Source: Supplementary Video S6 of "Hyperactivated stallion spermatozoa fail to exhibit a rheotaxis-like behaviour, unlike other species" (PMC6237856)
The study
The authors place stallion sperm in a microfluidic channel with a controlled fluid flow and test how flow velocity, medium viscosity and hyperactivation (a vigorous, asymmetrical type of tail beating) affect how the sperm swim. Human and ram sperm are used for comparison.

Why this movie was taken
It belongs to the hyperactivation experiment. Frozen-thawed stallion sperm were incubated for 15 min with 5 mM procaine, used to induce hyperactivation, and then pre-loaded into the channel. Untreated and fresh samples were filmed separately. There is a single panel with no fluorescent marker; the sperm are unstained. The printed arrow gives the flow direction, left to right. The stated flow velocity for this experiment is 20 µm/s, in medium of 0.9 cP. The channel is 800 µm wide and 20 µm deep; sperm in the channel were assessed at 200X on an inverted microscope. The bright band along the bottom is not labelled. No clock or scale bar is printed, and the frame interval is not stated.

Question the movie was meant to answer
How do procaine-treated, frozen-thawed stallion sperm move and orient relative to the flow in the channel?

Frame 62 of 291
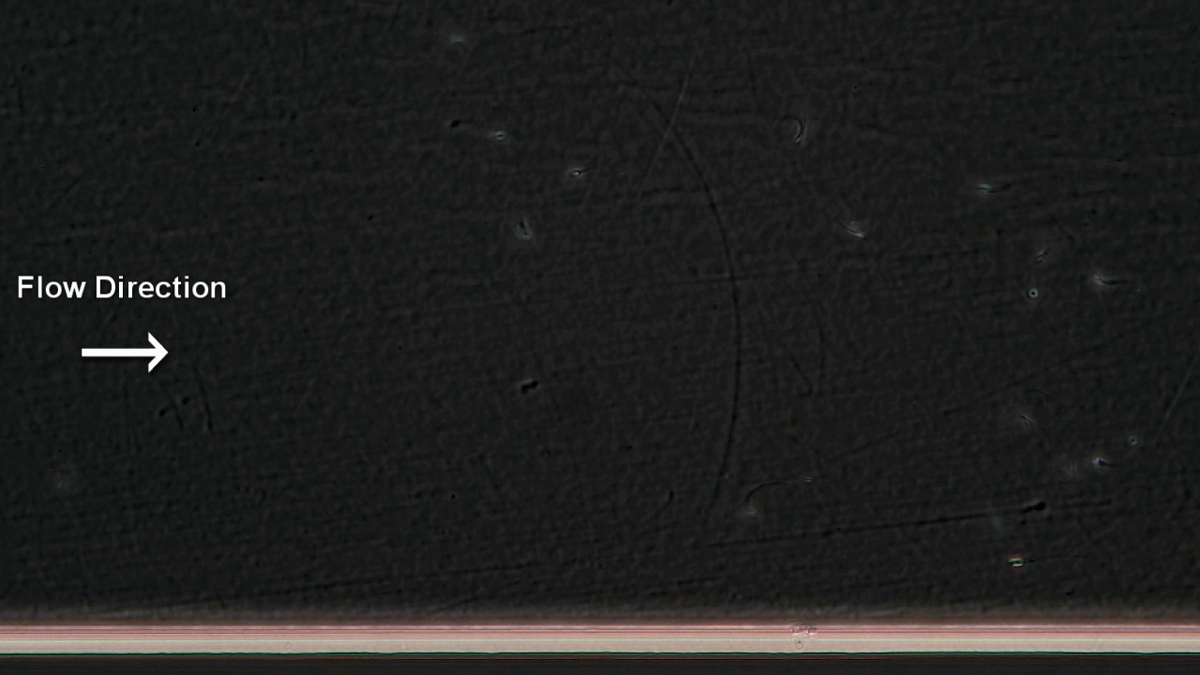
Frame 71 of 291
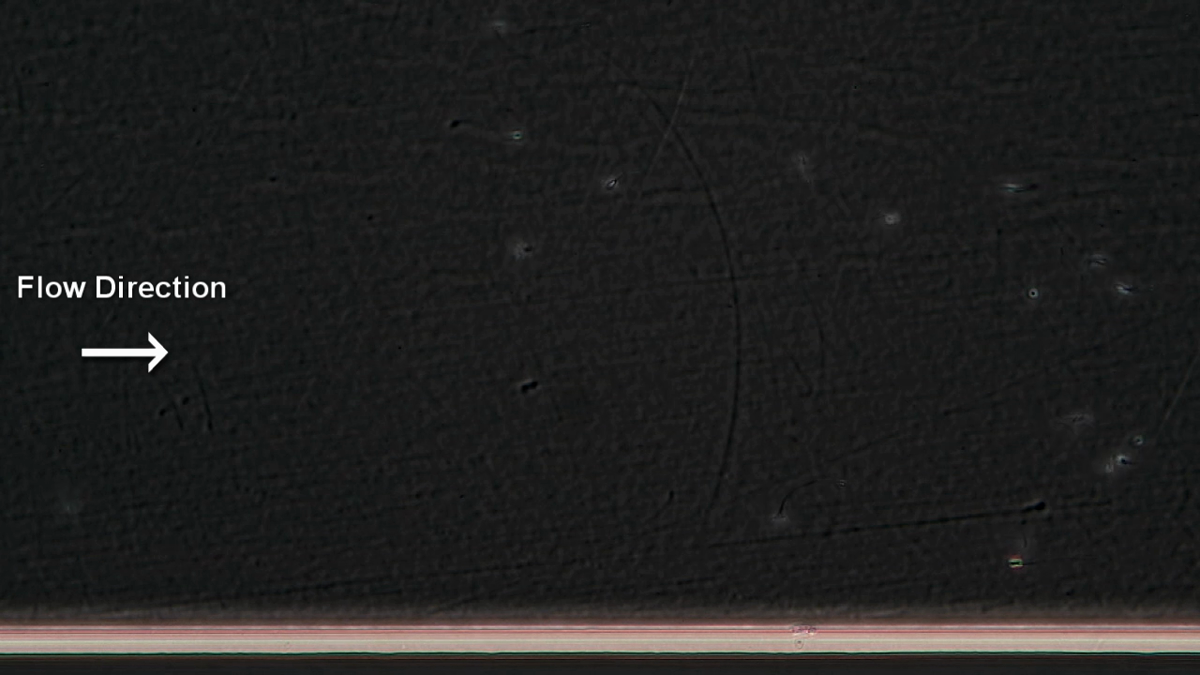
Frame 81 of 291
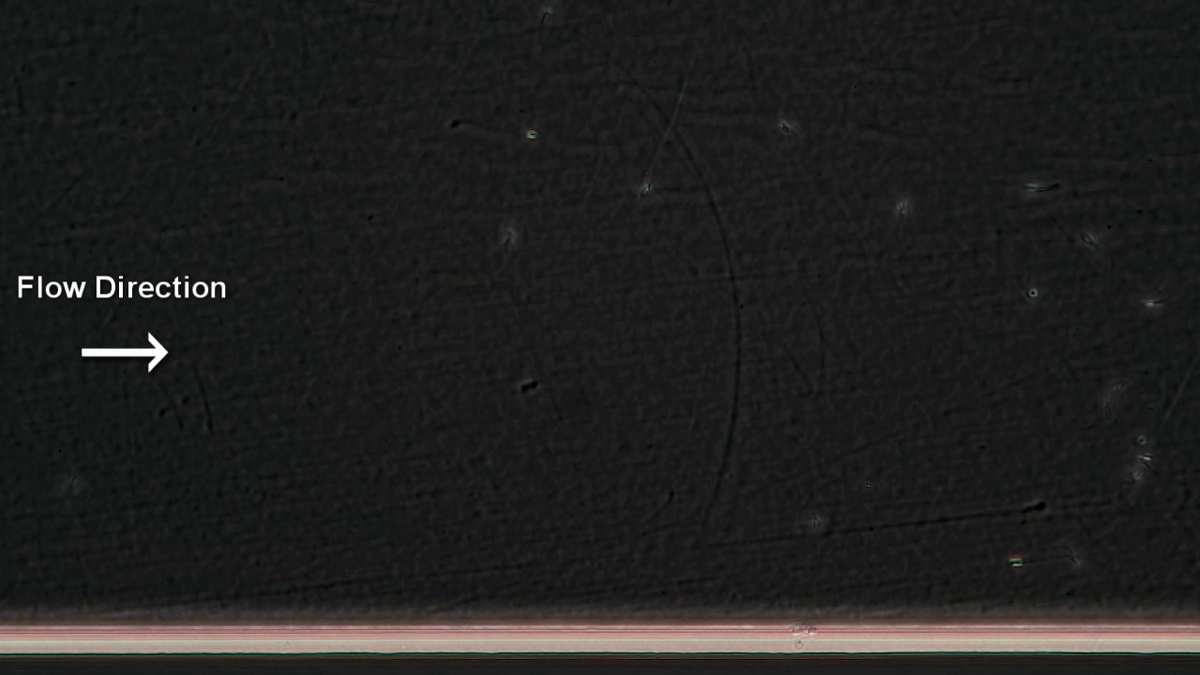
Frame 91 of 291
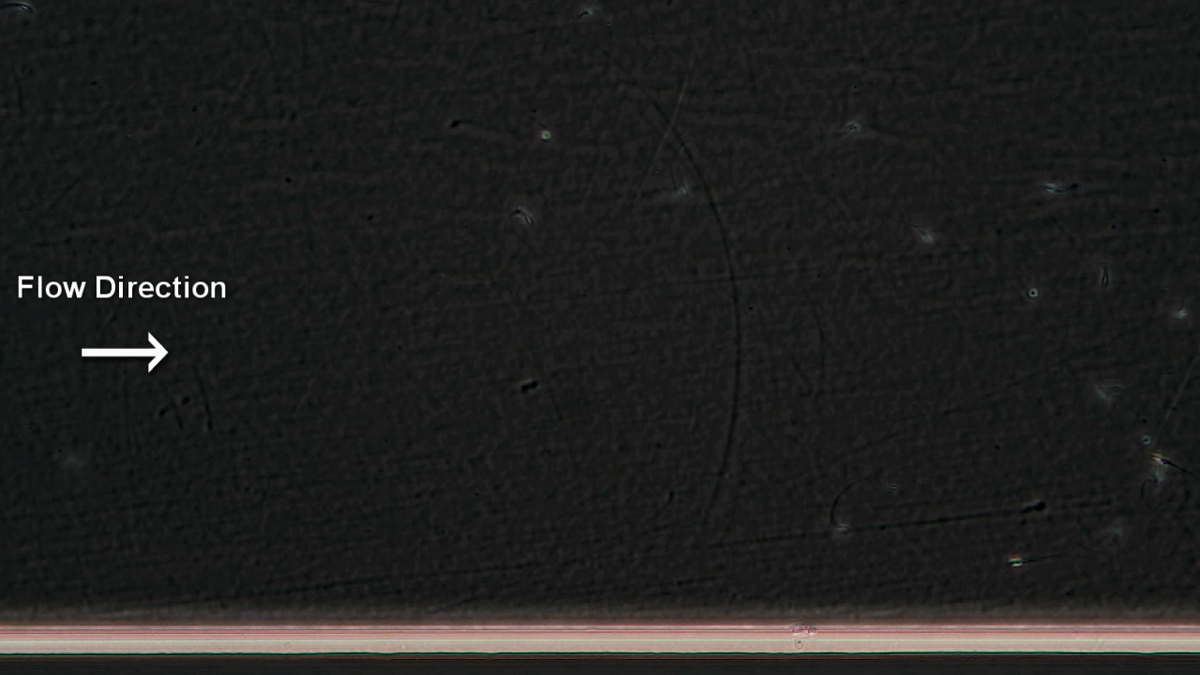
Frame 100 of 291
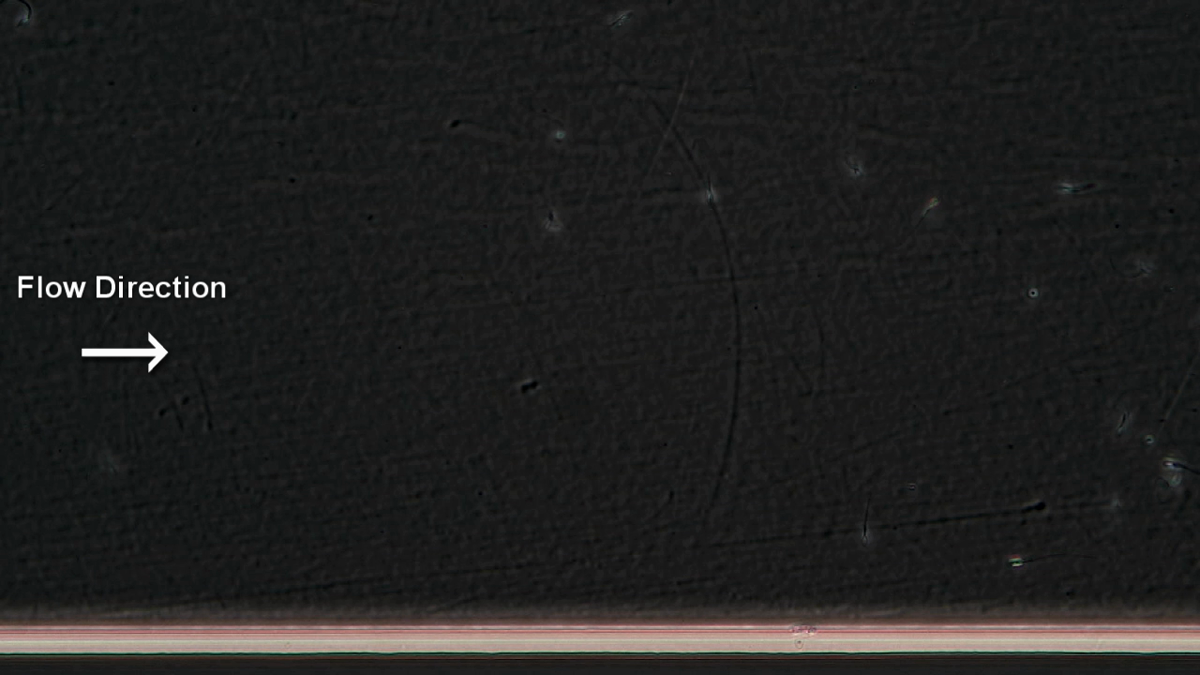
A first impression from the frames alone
A drifting sperm slows by about half beside a circling sperm, then speeds up several-fold after they part. Seen: rough tracking on the sheets gives this sperm a fairly steady downstream drift over frames 62-143. Its drift is about half that over frames 143-224, while it stays within about a cell length of the circler and overlaps it repeatedly. After the last overlap (about 224-233) it speeds up, and over frames 254-282 it drifts about three times faster than when paired. The flow did not obviously change: the aligned sperm keeps its pace through the slowdown, and the slow small ring keeps its pace until about frame 254. While slow, the sperm is mostly compact with little visible tail; when it speeds up it is fainter and more blurred. Inference: it may have been held nearly upright with its head against floor or roof, or slowed by the circler's flow field or contact, and then released into faster mid-depth fluid. The notes attribute its greater drift to depth but do not describe this slow and fast phase.

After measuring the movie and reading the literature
Drifting sperm's speed changes fit slow circling
A sperm that seemed to be held back by a circling neighbour and then released was probably just swimming in a wide, slow circle while the flow carried it along, because it had slowed before they met and another sperm with no close neighbour shows the same cycle.

What could not be tested comes first: there is one encounter, no depth measurement and no tracer beads, so the cause is inferred.

The first reader saw a sperm drift downstream, slow by about half beside a circling sperm, and leave much faster. The speed change is there. The two cells keep their identities through the overlaps shown, and raw speed goes from 3.4 to 1.5 to 4.9 px/frame.

Holding and release by the neighbour is not supported. The sperm weaves across the stream through nearly two cycles, and its tail turns once round the head in each. Its speed follows its cross-stream position (r = 0.955), as expected for a cell that swims a wide circle while being carried along. Circle plus drift cuts the error in x from 32 px to 6 px, or 4 px if stretched.

The sperm was slow at frames 20-45, long before the encounter, although another sperm was then 45-50 px away. A rule learned only from frames 1-110 predicts the later slowdown and most of the rise (r = 0.94). Slowing starts 63-86 px from the circler and speed recovers during the last overlap. A second sperm with no close neighbour (median 113 px) shows the same cycle twice, turning clockwise in both path and tail. That meets the reader's own refutation criterion.

Counts: of 22 long drifting tracks, 8 sweep widely across the stream and 7 of the 8 link speed to position. Only two give clean wide paths over about two cycles, and one of the 8 goes against the reading (r = -0.23).

Timing contributes too. Most sperm advance about 2.4 times too far per frame near 56-66 and about half as far near 221-236, by dropped frames or by a pump pulse.

Evidence for some effect of neighbours remains. Speed is 9-17% below prediction in parts of the approach and encounter. Near-versus-far speeds were lower near in 4 of 8 tracks here and 5 of 8 in S8, by 5-19% there. Samples are small and mixed, and none with enough frames shows halving. The stretched path and the blur in the fast phase suggest a depth change as well.

The source paper shows star-shaped circling without flow and downstream sweeping with flow; its Fig 5 and S9 give only counts and percentages. Circling with weak response to flow is described in bull sperm (PMC8387022). This is ordinary circling plus drift, of low interest.

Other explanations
1. Held by contact with, or by the flow field of, the circler (about 0.07 as main cause). For: the second slow phase overlaps the encounter; a residual correlation with distance remains (partial r = 0.28 given y; y given distance 0.92); speed is 9-17% under prediction at 110-143 and 9% under at 165-190. Against: slowing starts at 63-86 px, an earlier slow phase without the circler, and speed recovered to 2.86 during the last overlap (210-233).

2. Any neighbour slows it. For: another sperm was 44-49 px away in the first slow phase. Near versus far in the main movie: of 8 steady tracks with both kinds of frame, 4 were slower near (T8 1.27/2.25 on 3 frames, T12 1.80/2.04, T46 1.97/2.26, T29 1.54/1.63 on 1 far frame) and 4 were not (T7, T11, T33, T35). S8: 5 of 8 slower by 5-19%. A small slowing is therefore not excluded; halving is not seen with adequate samples. Against: track 31 cycles alone.

3. Depth or attachment switching without circling (about 0.1). Focus changes with speed; the regular tail turn and y swing would be unexplained.

4. Uneven timing or flow. Real, but the cycle survives correction. Dropped frames and a pump pulse were not told apart.

5. Identity swap: not seen.

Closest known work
Nearest: PMC8387022 (opened, passages): non-rolling bull sperm with asymmetric beating swim in circles and are less susceptible to flow; orientation in flow is modelled as intrinsic turning plus a shear term. Same: circling with weak response to flow. Left as new: only a stallion example in which the circle shows as a speed cycle of a drifting cell. PMC6237856 (source, opened): star-shaped circling and downstream sweeping, reported separately. PMC13187331 (opened, passages): circling and wandering gaits of hyperactivated bull sperm; no flow case in the passages read. Abstracts only: PMC6668461 (E. coli oscillatory rheotaxis), PMC9135748 (droplet oscillatory rheotaxis), PMC4031982 (human and bull sperm rheotaxis).

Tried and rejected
Automatic tail angle: too noisy, so tail direction is by eye. Simple auto-tracks of the small ring and circlers jumped between cells and were not used. The 5 px/frame peak near frame 62 is mostly a jump common to most sperm. My first reading of S8 (no slowing, no cycle) was too strong and is corrected with a check: small slowing in 5 of 8, a threefold cycle in 1. The circler's own drift was not cleanly tracked.

